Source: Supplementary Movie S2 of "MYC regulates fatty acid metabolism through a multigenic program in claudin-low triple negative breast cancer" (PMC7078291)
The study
The authors use human mammary epithelial (HME) cells stably expressing the oncogene MYC, alongside matched cells expressing TERT (telomerase reverse transcriptase) or HER2, to ask how MYC affects the handling of fatty acids.

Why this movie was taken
It shows living MYC HME cells after addition of BODIPY-C12, a fluorescently labelled 12-carbon fatty acid (dodecanoic acid); a companion movie shows TERT HME cells. Cells sit on a thin Matrigel layer on glass and receive no inhibitor. Fluorescence reports the labelled fatty acid. It is a single-panel widefield view (40x objective). The display is greyscale with a red-yellow-white scale; no key is given, and it probably codes intensity. No clock or scale bar is visible in the frames supplied. The stated duration is 6 h and the stated interval 5 min, but the file has 101 frames, which at 5 min would be about 8.3 h, so exact timing is unsure.

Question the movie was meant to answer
How does the BODIPY-C12 signal in these cells behave over time, where is it, and what do the cells themselves do?

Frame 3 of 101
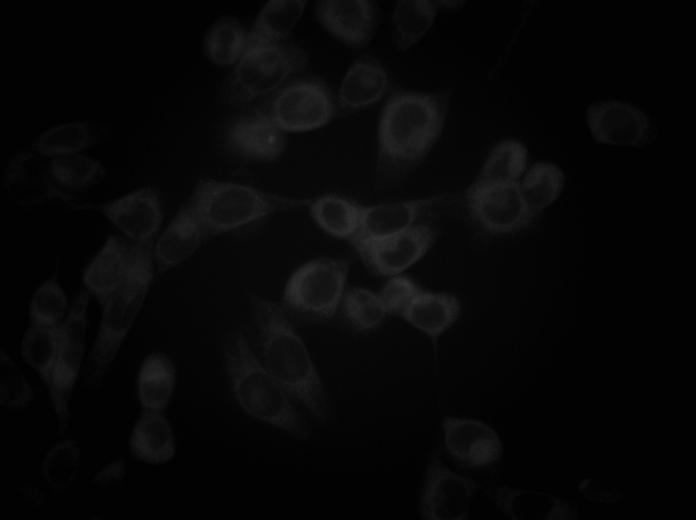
These are human mammary epithelial cells driven by MYC, at the first appearance of a fluorescent fatty acid. Fatty acids generally enter cells by crossing the plasma membrane, helped by transport proteins, and are trapped by coupling to coenzyme A. From there they can be built into membrane phospholipids, largely in the endoplasmic reticulum (ER), stored as triglyceride in lipid droplets, or passed to mitochondria for oxidation. The experiment asks how much BODIPY-C12 MYC cells accumulate and where it goes. The signal follows the fluorophore, so it cannot by itself distinguish free fatty acid from its products.

The two frames before this one are blank; if they are an unlabelled baseline, uptake shows within a single interval. Every recognisable cell now carries label, though weakly. BODIPY-C12 fills the cytoplasm, is strongest around the nucleus and outlines many nuclei, leaving their interiors darker. This fits entry into internal membranes, probably ER and nuclear envelope, with mitochondria possible too. Storage in large droplets is not evident; one compact bright spot lies in a blurred, probably rounded cell. Labelling differs between neighbours, although uneven illumination may favour central cells.

The cells are sparse, forming small clusters rather than a closed epithelial sheet. Some are rounded, including a pair of bodies joined at a waist, perhaps late in division; others are spindle-shaped, and several extend thin processes toward neighbours.

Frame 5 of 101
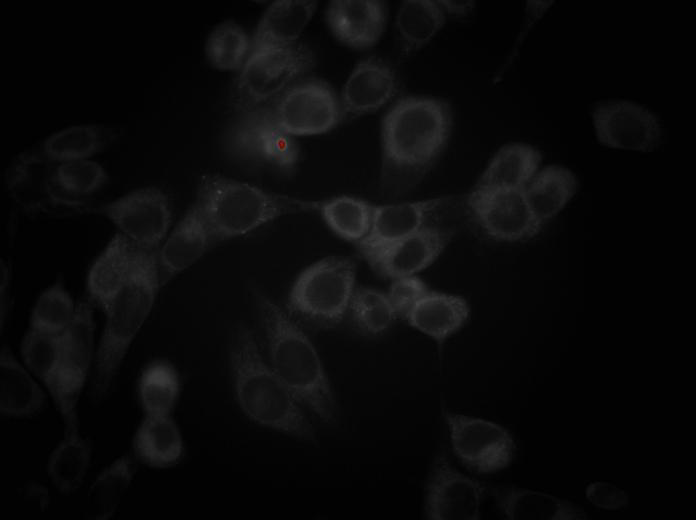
The MYC cells are still taking up BODIPY-C12, and some are beginning to concentrate it into discrete compartments. The angular cell near the middle of the chain, almost smooth before, now holds several small puncta beside its nucleus and near its edge; a few also appear in the small clustered cells below. These are probably nascent lipid droplets, where acylated fatty acid made into triglyceride at the ER is packaged, but endosomes or lysosomes could look the same, and slightly sharper focus may help reveal them.

The compact spot in the blurred cell brightens with each frame and now stands well above everything else in the field, so label is accumulating there far faster than in its neighbours. That cell may be stressed or dying, carry a dense lipid store, or be a thick rounded body seen out of focus.

Elsewhere the perinuclear, membrane-like pattern persists and has brightened modestly, though the background also fluctuates. Cell shapes and contacts barely change.

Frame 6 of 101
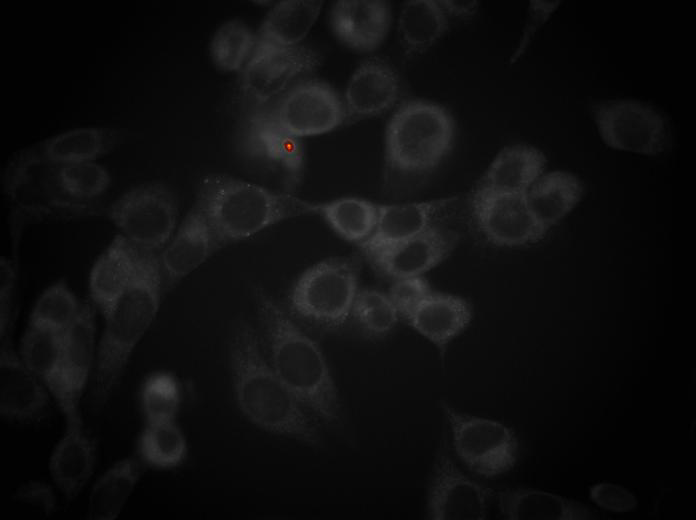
The MYC cells keep most of their BODIPY-C12 in the perinuclear membrane network, and the discrete compartments in the angular cell persist. Its puncta are again visible beside the nucleus and along the cell margin, so they are unlikely to be noise. Their arrangement and relative brightness differ, with several now strung along the upper edge. Small droplets or endosomes carried along microtubules could do this, but a slight focus change could too, and single puncta cannot be traced with confidence over one step.

The compact spot in the blurred cell brightens by about half in this one step, and the gain is sharply local, which points to concentration in that cell, probably in a dense lipid store or thick, rounded cytoplasm; damage is also possible.

Diffuse labelling elsewhere rises too, but much of that rise is shared with the cell-free background, so true uptake over this step is modest. The cells only slightly adjust their outlines.

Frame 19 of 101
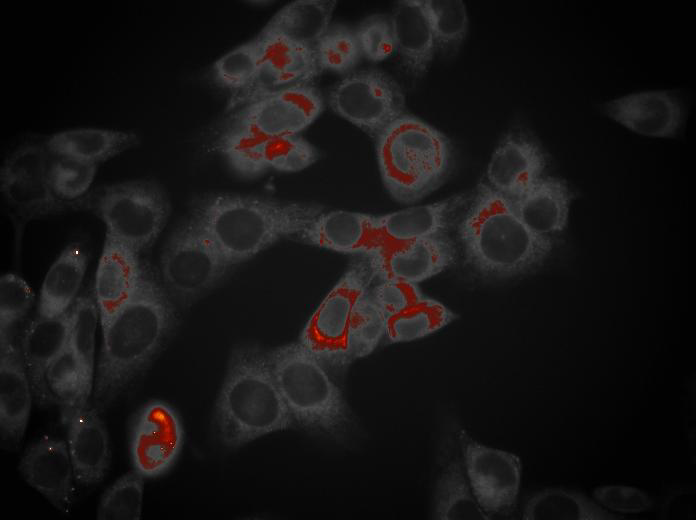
The MYC cells keep importing BODIPY-C12 faster than they lose it, and one of them divides. A rounded cell at the top of the field, ring-like around a darker centre from the start, turns oval, becomes a dumbbell one frame later and is two bodies by the next. Both daughters inherit label but stay only moderately bright.

Elsewhere cytoplasm brightens and many cells gain crescents or one-sided perinuclear patches while nuclei stay darker. This suggests label held in crowded ER and Golgi membranes, perhaps mitochondria. The patches' sharp edges reflect the colour threshold, not organelle boundaries.

Accumulation is uneven: the rounded pair draws together into a compact oval and becomes very bright, first at its two outer ends, whereas flat, spread cells rise less. Thicker cytoplasm contributes in widefield, so uptake per cell may differ less than it appears.

The blurred body now shows at least two cells, and its compact spot gives way to a broader patch where they meet, which peaks and then dims; a steadily filling store is unlikely. The angular cell's puncta fail to enlarge, but tiny intense puncta appear in the clustered cells at the left, probably lipid droplets or lysosomes.

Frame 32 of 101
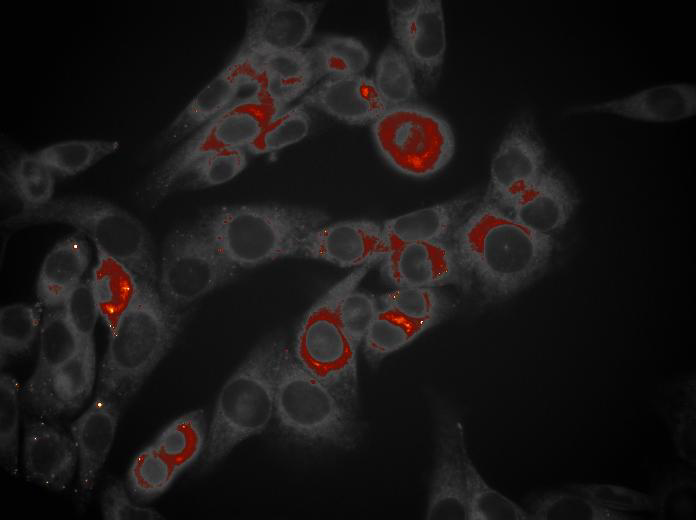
The MYC cells now move more BODIPY-C12 into discrete compartments while the perinuclear pool keeps filling. Tiny intense puncta, earlier mostly in the left cluster, appear along the margins of central chain cells and multiply. This fits lipid droplets budding from ER as esterified fatty acid accumulates, though lysosomes remain possible. A cell at the left builds its crescent steadily and then gains bright foci, suggesting local concentration. A neighbour of the large rounded cell intensifies one compact spot beside its nucleus, probably around the Golgi or in lysosomes.

Shape still affects brightness. The compact oval elongates and dims as two nuclei come clear again, so much of its earlier brightness probably reflected thickness. The once-blurred body flattens into two cells with clear nuclei, so neither was dying. The large cell rounds further, its label spreading from a partial rim into a thick ring; it could be preparing to divide, but no chromosomes or cleavage are visible.

The cells remain motile: the upper cluster stretches out, the recent daughters at the top drift apart and begin to spread, and shared-looking patches in the chain separate as neighbours shift.

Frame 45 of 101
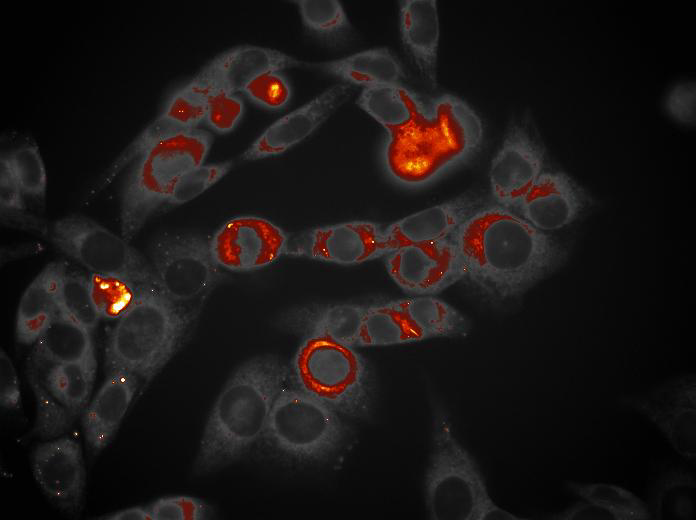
Several MYC cells are rounding up, and one divides, which concentrates their BODIPY-C12-labelled membranes. In the upper cluster a cell rounds into a ring, stretches into a dumbbell with a bright outer lobe and is two compact bodies one frame later; label is first brightest toward the far end of one daughter, not at the cleavage site.

The angular cell is entering mitosis. It stays flat with a smooth nucleus for over half the interval, then quickly contracts, its label closing in around an irregular dark centre. That fits nuclear envelope breakdown, with the spindle and chromosomes excluding membranes, though DNA is unlabelled.

The large round cell brightens until its nucleus is hidden, then becomes lobed in the last frame; it may be dividing or respreading. Some of these gains must reflect thickness rather than faster uptake.

The left crescent cell behaves differently. It shrinks into an intensely labelled, granular mass and stays compact, suggesting injury or dense lipid-filled compartments. Meanwhile chain cells that remain flat gain only modest perinuclear label and keep bright puncta, so slow accumulation continues without rounding.

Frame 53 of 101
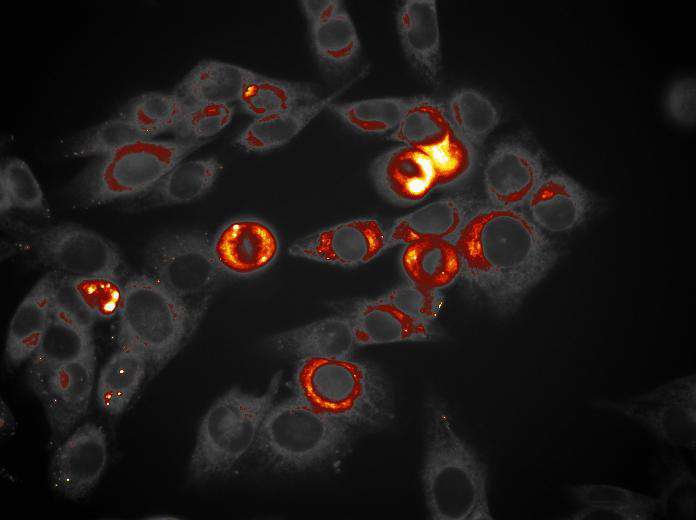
Several MYC cells are now passing through division, carrying their BODIPY-C12-labelled membranes with them. The large round cell, whose lobing was ambiguous, pinches into two bodies that then press back together. One regains a dark nucleus-like centre, fitting cytokinesis followed by nuclear re-formation, so division now looks more likely than simple respreading. The upper-cluster daughters flatten, dim and reveal nuclei within about eight frames of separating, each with a bright juxtanuclear spot, probably membranes gathered around the Golgi. Those spots do not simply face the sister: soon after separation one lies on the outer side of its cell.

The angular cell stays round while its dark centre narrows to an upright slit, probably the chromosome and spindle region at or near metaphase. A lower chain cell quickly loses its smooth nuclear outline and rounds, probably entering mitosis.

Accumulation also continues without rounding: the large flat cell at the chain's end gains a brighter perinuclear crescent, so thickness alone is an unlikely explanation there. The shrunken left cell remains granular and intense, without respreading.

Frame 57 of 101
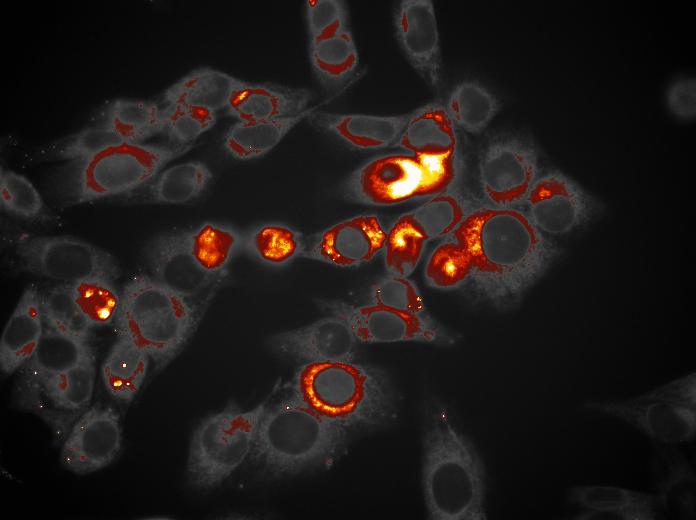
Two MYC cells complete the divisions they had been preparing, and each splits its BODIPY-C12-labelled membranes between both daughters. In the angular cell, the upright dark slit gives way to a dark band lying across it, fitting chromosomes separating from a metaphase plate. By the next frame a furrow pinches the cell along that axis, and two separated bodies follow. This supports the metaphase reading. The lower chain cell divides almost in step: its dark centre elongates, its waist narrows, and two bodies replace it, one with label concentrated in a hook.

After a longer rounded phase, each split takes only a few frames. Both daughters are bright, so the labelled pool is shared, though not demonstrably equally; their compactness also raises brightness.

The earlier, brightest pair stays in contact while one member elongates around its dark nucleus, probably respreading. Flat cells keep accumulating label slowly, with new perinuclear patches in several, while the shrunken left cell remains compact, with several intense foci.

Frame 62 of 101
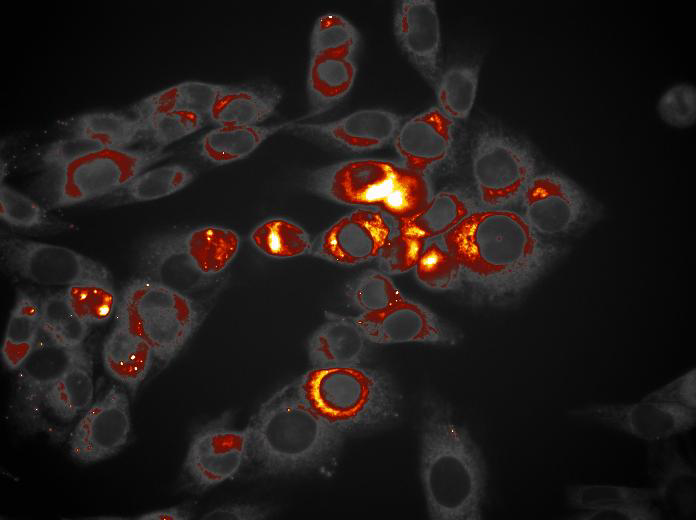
The newly divided MYC cells are leaving mitosis and reorganising their BODIPY-C12-labelled membranes. The angular cell's daughters stop being compact balls. One sends lobes toward its sister within a step or two, then fills out into a broader, dimmer cell with scattered puncta. The other becomes lens-shaped and gathers its label into a bright central bar with darker areas on either side, probably ER and Golgi membranes packed beside a re-forming nucleus. The sisters therefore look unlike each other, through different shape or unequal inheritance.

The lower chain daughters draw closer, each with one concentrated bright patch. In the earlier, brightest pair, the saturated area shrinks as both members flatten and their brightest regions meet across their contact. This dimming supports thickness as part of their earlier brightness, rather than sudden fatty acid loss.

Flat cells meanwhile keep accumulating label: one below the chain consolidates a scattered patch into a compact juxtanuclear mass, and a left-cluster cell enlarges its crescent. The shrunken left cell still has not respread.

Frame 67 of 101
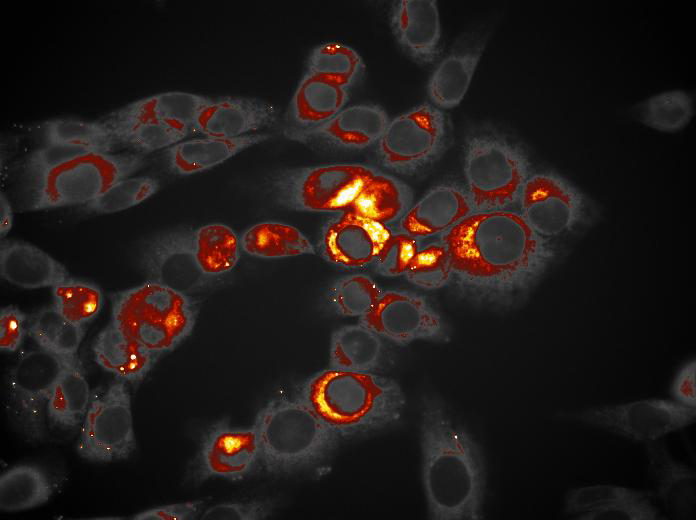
The MYC cells leaving division keep respreading, and their BODIPY-C12-labelled membranes settle into interphase-like positions. In the angular cell's elongating daughter, the bright central bar tilts, breaks up and dims as the cell stretches. That suggests redistribution and thinning more than fatty acid loss. Its sister stays compact, with shifting puncta. The brightest pair loses more of its saturated area, leaving a distinct boundary with intense label on both sides. The lower chain daughters likewise concentrate label toward each other while at least one regains a nucleus-like dark area, probably with ER and Golgi packed between sister nuclei.

The large cell in the left cluster changes fastest: its flanking crescents expand into a continuous bright mass, and its smooth centre becomes two irregular dark areas. It may be dividing, but contraction of a binucleate cell could look similar.

Accumulation continues elsewhere: the central cell below the brightest pair gains perinuclear label around a smooth nucleus. The cell below the chain intensifies its juxtanuclear mass, partly as it narrows.

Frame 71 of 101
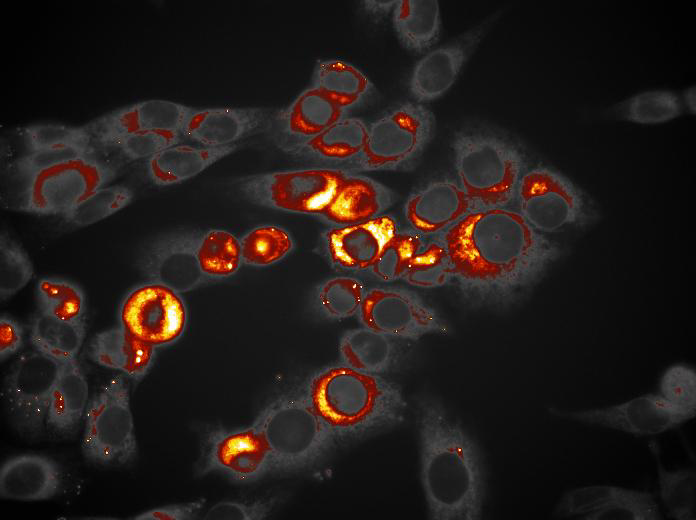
The large left-cluster cell commits to rounding, most likely mitotic entry. Its two irregular dark areas draw together into one dark centre, while BODIPY-C12-labelled membranes close around it in a thick, near-saturated ring. If the cell was binucleate, both chromosome sets may now share one spindle; a lobed nucleus losing its envelope would look similar. So much gain within four frames points mainly to contraction and thickness, not faster uptake.

The bright cell below the brightest pair keeps a bounded nucleus. Its nuclear region takes on a patchy look because faint signal there rises just past the colour threshold, probably out-of-focus light from the heaped cytoplasm, so it gives no evidence of mitosis.

The angular cell's elongating daughter reverses course. Its tapered process thins and retracts, the cell rounds, and label gathers into one bright spot, probably juxtanuclear Golgi or ER. Its sister also remains compact, so neither is yet firmly spread.

The cells keep migrating: two stacked cells that came in from the top edge press against two others, forming a group of four above the brightest pair. That pair keeps its intense label at the shared contact, and the flat cells' perinuclear pools change little.

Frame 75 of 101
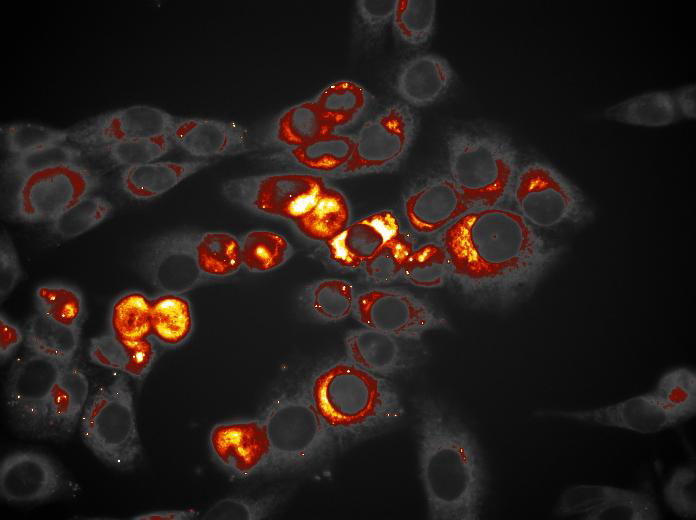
The large left-cluster MYC cell divides, confirming that its rounding was mitotic. Its BODIPY-C12-labelled ring holds for most of the interval; then the dark centre broadens sideways, with bright membrane above and below, probably as chromosomes separate in anaphase. One frame later a furrow splits it into two bright lobes of similar size. Two lobes mean a bipolar division, even if the cell began binucleate, and both inherit substantial label.

The cell below the brightest pair stretches around its bounded nucleus and does not round.

In the brightest pair, one daughter rounds again and brightens as its darker area fills in. Renewed contraction is likelier than a second mitosis so soon after the first. The angular cell's daughters come into contact but stay compact.

The cell below the chain contracts into a notched, bright mass that hides its nucleus, perhaps before mitosis or from injury. A spindle-shaped cell above the four-cell group retracts its process and rounds without much brightening, so rounding alone does not guarantee intense label.

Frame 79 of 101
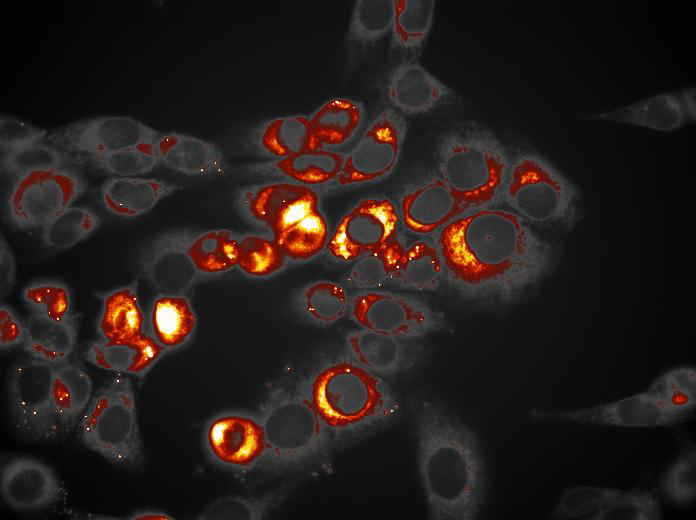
The left-cluster MYC cell finishes separating its daughters, which then handle their BODIPY-C12-labelled membranes differently. They part within one frame; one elongates, dims and grows angular corners as it starts to respread, while its sister stays compact and its centre saturates. The sister's gain probably reflects thickness and membranes gathered over the re-forming nucleus, although unequal inheritance remains possible.

The contracted cell below the chain loses its notch, rounds and then resolves into a bright ring around a small, elongated dark centre. This favours mitosis over injury, with membranes excluded from a probable spindle and chromosome region.

The lower chain daughters are further on: they lie flat around clear nuclei, and their bright masses break up into a dim perinuclear pool with scattered puncta. In the brightest pair, the recontracted daughter regains dark areas while label concentrates against its sister, supporting transient contraction rather than another division. The neighbouring bright cell pulls in its corners around an intact nucleus. The cell above the four-cell group re-extends points, so its rounding was also temporary. Perinuclear label in flat cells edges up.

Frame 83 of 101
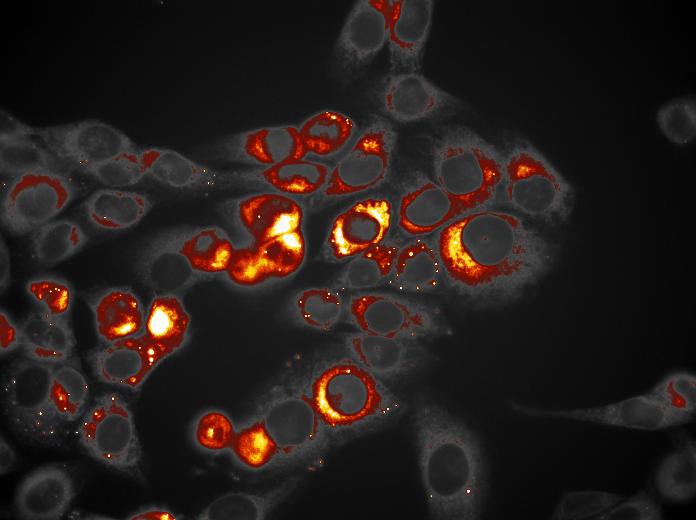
The ring-shaped MYC cell below the chain divides, confirming that its rounding was mitotic and not injury. Its slit-like dark centre looks rounder by the third frame, perhaps because the spindle turned; one frame later the cell elongates and its waist pinches, and then two bodies stand barely joined. Both receive BODIPY-C12-labelled membranes, though the one beside the flat neighbour looks larger and brighter, from unequal sharing or greater thickness.

The left-cluster daughters reorganise next. The one that had grown corners rounds off, reversing its early respreading, while dark areas open inside it and its label gathers at one edge near its sister, probably as ER and Golgi pack beside a re-forming nucleus. The sister's saturated region shrinks somewhat as its dimmer cytoplasm broadens, supporting thickness over a fixed excess of fatty acid.

One of the angular cell's daughters has moved up to the brightest pair and presses against it so closely that their border blurs, but overlap is likelier than fusion. At the far right, a tapered cell retracts and rounds while staying dim, so contraction alone does not create intense label. The large flat cell at the chain's end brightens its crescent without rounding, a gain more likely to reflect continued uptake.

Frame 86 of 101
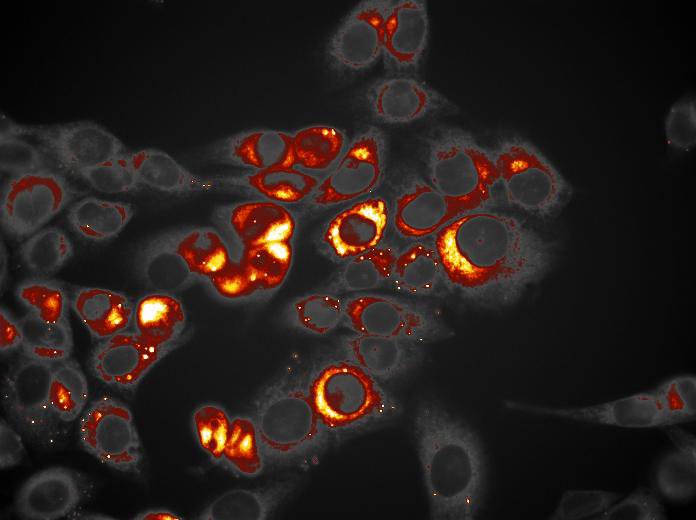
The newest MYC daughters, below the chain, begin rebuilding interphase organisation while pressed together. Within a step they meet and flatten along their contact, and elongated dark areas appear inside them between bright bands. These are probably chromosome masses or re-forming nuclei, with BODIPY-C12-labelled ER packed around them. The initially smaller, dimmer daughter now nearly matches its sister, so the earlier difference probably owed much to shape and thickness and is weak evidence for unequal inheritance.

The left-cluster daughters are slightly further along. In one, patchy dark areas resolve into a rounded nucleus, with label in a juxtanuclear patch facing its sister. The sister keeps its saturated mass but reshapes it, so its concentration persists longer. Beside them the long-shrunken left cell loses its most intense foci, which argues against a fixed, dying remnant.

In the brightest pair, the lower member's dark areas become clearer while label stays against the shared contact. A cell in the group above that pair rounds and loses its clear nuclear outline; contraction or mitotic entry could explain this. The large flat cell's crescent keeps brightening.

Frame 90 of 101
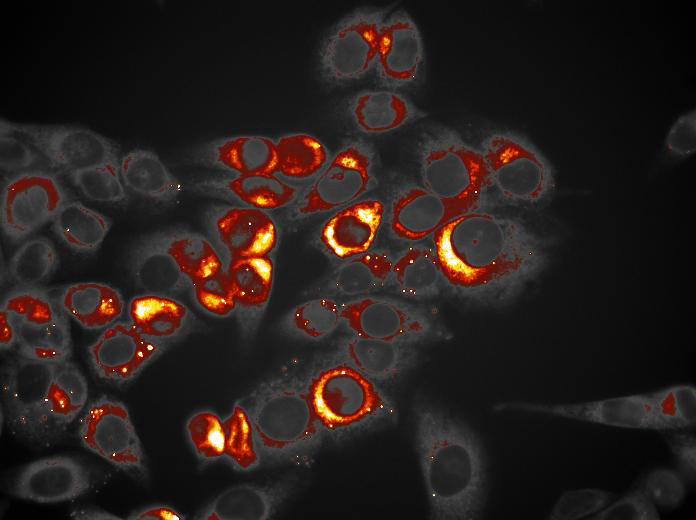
The divided MYC cells continue sorting BODIPY-C12-labelled membranes away from their nuclei, and the slowest now catch up. In the left-cluster sister that held a saturated mass, the label flattens step by step into a cap as a dark oval opens beside it, probably its nucleus coming into view. Her delay therefore looks more like a lag in reorganising or flattening than a lasting excess of fatty acid.

The newest daughters diverge again: one gathers label into a saturated mass facing its sister, while the other narrows around a curved band. ER and Golgi probably pack toward the contact, as in the brightest pair, whose own shared label persists. A dim process grows out beneath that pair, fitting renewed spreading of its lower member.

The angular cell's daughter pressed against them regains a visible border and a dark centre, supporting overlap over fusion; she is only now reorganising, over thirty frames after her division. The rounded cell in the group above has not divided, so mitosis there remains unproven. The large flat cell's crescent brightens again without rounding, consistent with undivided cells still accumulating label.

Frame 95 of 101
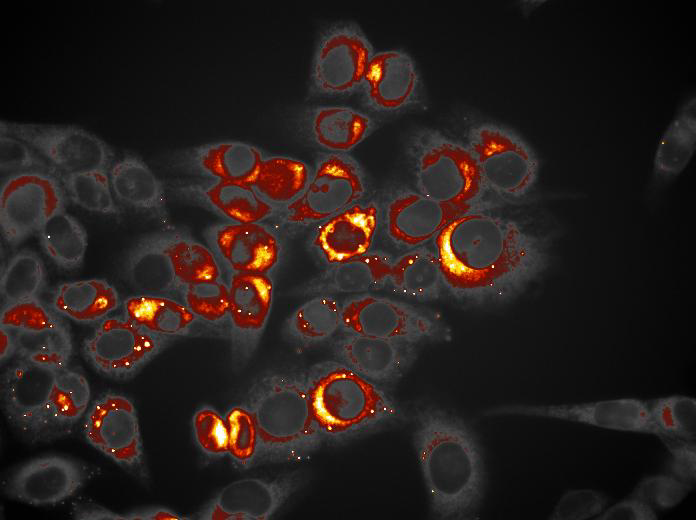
The MYC cells leaving division now settle BODIPY-C12-labelled membranes beside clear nuclei. In the slow left-cluster daughter, the cap becomes a patch at one end as the nucleus sharpens at the other, and the saturated area shrinks. This supports delayed reorganisation over a lasting fatty acid excess. The newest daughters, which had diverged, look alike again: the narrow one broadens into an oval ring around a dark centre, and both keep intense label at their contact.

The angular cell's daughter beside the brightest pair loses her bright mass while an oval nucleus appears, probably as membranes redistribute and the cell flattens. The rounded cell in the group above broadens and grows corners without dividing, which weakens mitosis there.

Polarised label is not unique to mitotic exit. The small cell beneath the topmost pair shifts from paired crescents to one juxtanuclear patch, and the topmost pair, not seen to divide, holds patches on both sides of its contact, one brightening. The bright central cell's margin turns knobbly, perhaps from blebbing or retraction. Flat cells keep their perinuclear pools and puncta.

